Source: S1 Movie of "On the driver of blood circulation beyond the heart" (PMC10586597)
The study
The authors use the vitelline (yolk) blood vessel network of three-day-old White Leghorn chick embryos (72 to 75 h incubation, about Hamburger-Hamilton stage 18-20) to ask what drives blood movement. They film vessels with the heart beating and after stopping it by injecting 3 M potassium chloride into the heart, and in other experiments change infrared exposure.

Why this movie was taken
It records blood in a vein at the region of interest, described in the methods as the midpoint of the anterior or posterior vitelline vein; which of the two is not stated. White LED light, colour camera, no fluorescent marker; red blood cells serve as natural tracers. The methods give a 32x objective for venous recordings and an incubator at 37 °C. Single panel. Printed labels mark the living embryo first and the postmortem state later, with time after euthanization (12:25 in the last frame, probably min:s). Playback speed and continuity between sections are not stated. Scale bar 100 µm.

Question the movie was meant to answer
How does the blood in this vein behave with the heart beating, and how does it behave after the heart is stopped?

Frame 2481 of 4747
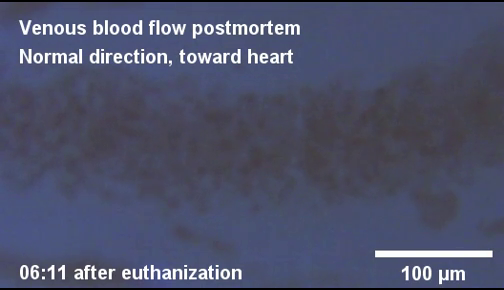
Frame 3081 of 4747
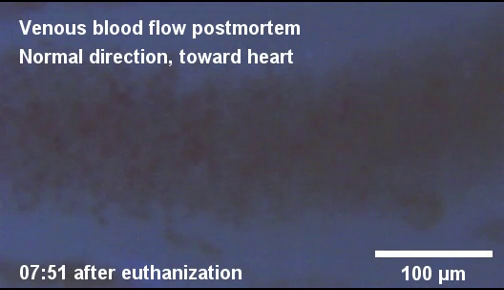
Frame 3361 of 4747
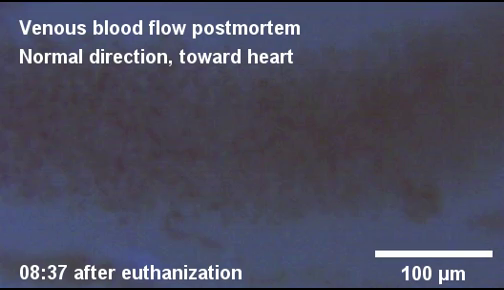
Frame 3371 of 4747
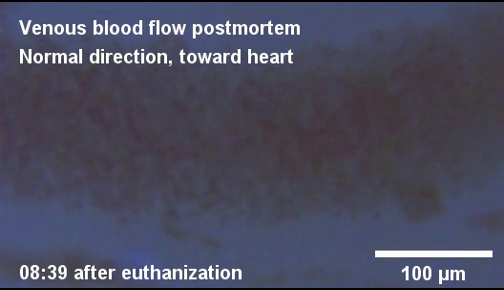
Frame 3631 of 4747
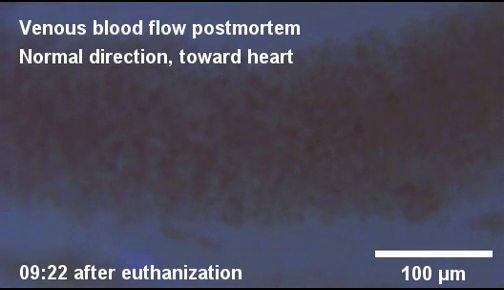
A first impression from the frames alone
One-way sheared flow persists for at least ten minutes without a heartbeat. Cells move one way, faster in the middle than along both margins, while neighbouring tissue drifts at only about 0.1 µm/s. That profile marks flow through the vessel and excludes rigid drift and local shuffling. Slow recoil, tilt, fluid shifts and a drive at the wall all remain possible. The movie itself does not show the heart or prove that the direction is heartward.

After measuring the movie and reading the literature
Vein blood keeps flowing, slowing, after heart stops
After a chick embryo's heart is stopped, blood in a yolk vein keeps moving one way, faster in the middle than near the edges, but it slows steadily over minutes in both vein recordings; the paper itself already reports the continuing flow.

After the heart of a three-day chick embryo is stopped, red cells in the yolk vein do keep moving. What could not be shown comes first: S1 gives no reliable speed before about 6.5 minutes, the heart is not in view, and no movie here tests the cause.

I measured displacement by averaged cross-correlation in strips along the vein. From 7:01 to 10:12 all 13 time windows, in every strip with an accepted peak, show leftward motion, labelled heartward. Speed falls from 38 µm/s at 6.8 min to about 5 at 10 min. At 8:40-9:10 the centre moves at 15 µm/s and the lower margin at under 1; the upper margin, cut off by the caption, slows only to about 10. Two landmarks move at no more than 0.18 µm/s. Reversing frame order flips the sign in 3 of 3 strips, and shuffling removes the moving peak. This is flow through the vessel.

Later, from 10:33, motion reads near zero. I do not rest on that: the image blurs at that moment and the stage is moved soon after.

S2 is the one independent repeat among four other movies opened. Blood labelled reverse crosses zero at 33 s and turns heartward, reaches about 80 µm/s at 5-6 min, and slows to 5 µm/s or less by 12 min. Slowing is therefore seen in 2 of 2 vein movies.

The S1 blood column thins, then widens and darkens at 3 of 3 positions while flow slows. That suggests a vein filling behind a resistant outlet, as the authors' response also says. S2 refills only weakly and ends narrower. In another embryo, S5, 2 of 2 arterial branches narrow, mainly before five minutes, but hardly at all during the minutes when S1's flow was measured. Passive redistribution remains my best guess at even odds; contraction or fluid shifts come next, and wall-driven flow is not excluded.

The paper already reports heartward flow for about 50 minutes, settling near 25 µm/s from two minutes, and plots postmortem venous velocity with infrared. Neither movie shows a steady plateau. Whether S2's rise was untreated is unstated, so its likeness to the infrared curve is only a question for the authors. The nearest other paper I opened concerns pressures in arrested pigs, with a retrograde gradient, and supports slow redistribution only in general.

Decisive tests: film heart, artery and vein together, clamp both ends, and record untreated time courses.

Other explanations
1. Wall-driven, infrared-fuelled surface-induced flow (the authors). For: persistence, infrared response (Fig 5), nearly constant arterial width after 5 min. Against: slowing within 12 min in 2 of 2 vein movies, though outflow resistance could cause that. No test here separates it. About 0.1.
2. Active vessel contraction, or osmotic and fluid shifts after KCl. For: delayed acceleration (S2) and arterial narrowing. Against: smooth muscle said to be not fully functional. About 0.25.
3. Residual heart movement: the paper says arrest in 1-2 s, but no heart view accompanies S1 and 1.3 s sampling could miss pulses. About 0.06.
4. Gravity, tilt, yolk motion: landmarks exclude rigid drift, not a small hydrostatic gradient; the authors argue against gravity. About 0.06.
5. Imaging artefact for 6.8-10.3 min: controls speak against it. About 0.02.

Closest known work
PMC10586597 (source, opened): same finding, same movie. What is left as new is only measurement detail: the lateral profile and the decay curve. PMC12495131 (opened in passages): nearest other paper opened; pigs after arrest, pressures equilibrate in about 30 s with pentobarbital but keep changing over 10 min after ventricular fibrillation. Same: minutes-long pressure redistribution. Differs: adult mammal, pressure not cell motion, reflexes present; its gradient was retrograde, so it does not support heartward flow directly. PMC5018186, PMC12644377, PMC9128096 (abstract openings only): recoil and venous capacitance in general. Earlier postmortem flow in mice, rats, dogs and chick embryos is cited by the source; those papers were not opened.

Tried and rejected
S1 living phase and 0-6.5 min: no peak above noise; a check shifts before frame 2610 are noise. S2 from about 2 to 4.5 min: no reliable peak. The -4.5 (S1) and -4.6 (S2) late values in a check are the edge of the static mask, not measurements. The rough 90 s exponential is not relied on: one low point and focus steps. Lag-6 values at 10:17-10:27 are noise (z 2-5, mixed signs). The S3 kymograph failed; by eye its blood front retreats and partly returns, unmeasured. S5 frame 4201 shows the embryo once, so arrest was not tested. An earlier draft of this report claimed that S1 practically stops at 10:30 and gave recoil 0.75; both are withdrawn as too strong.

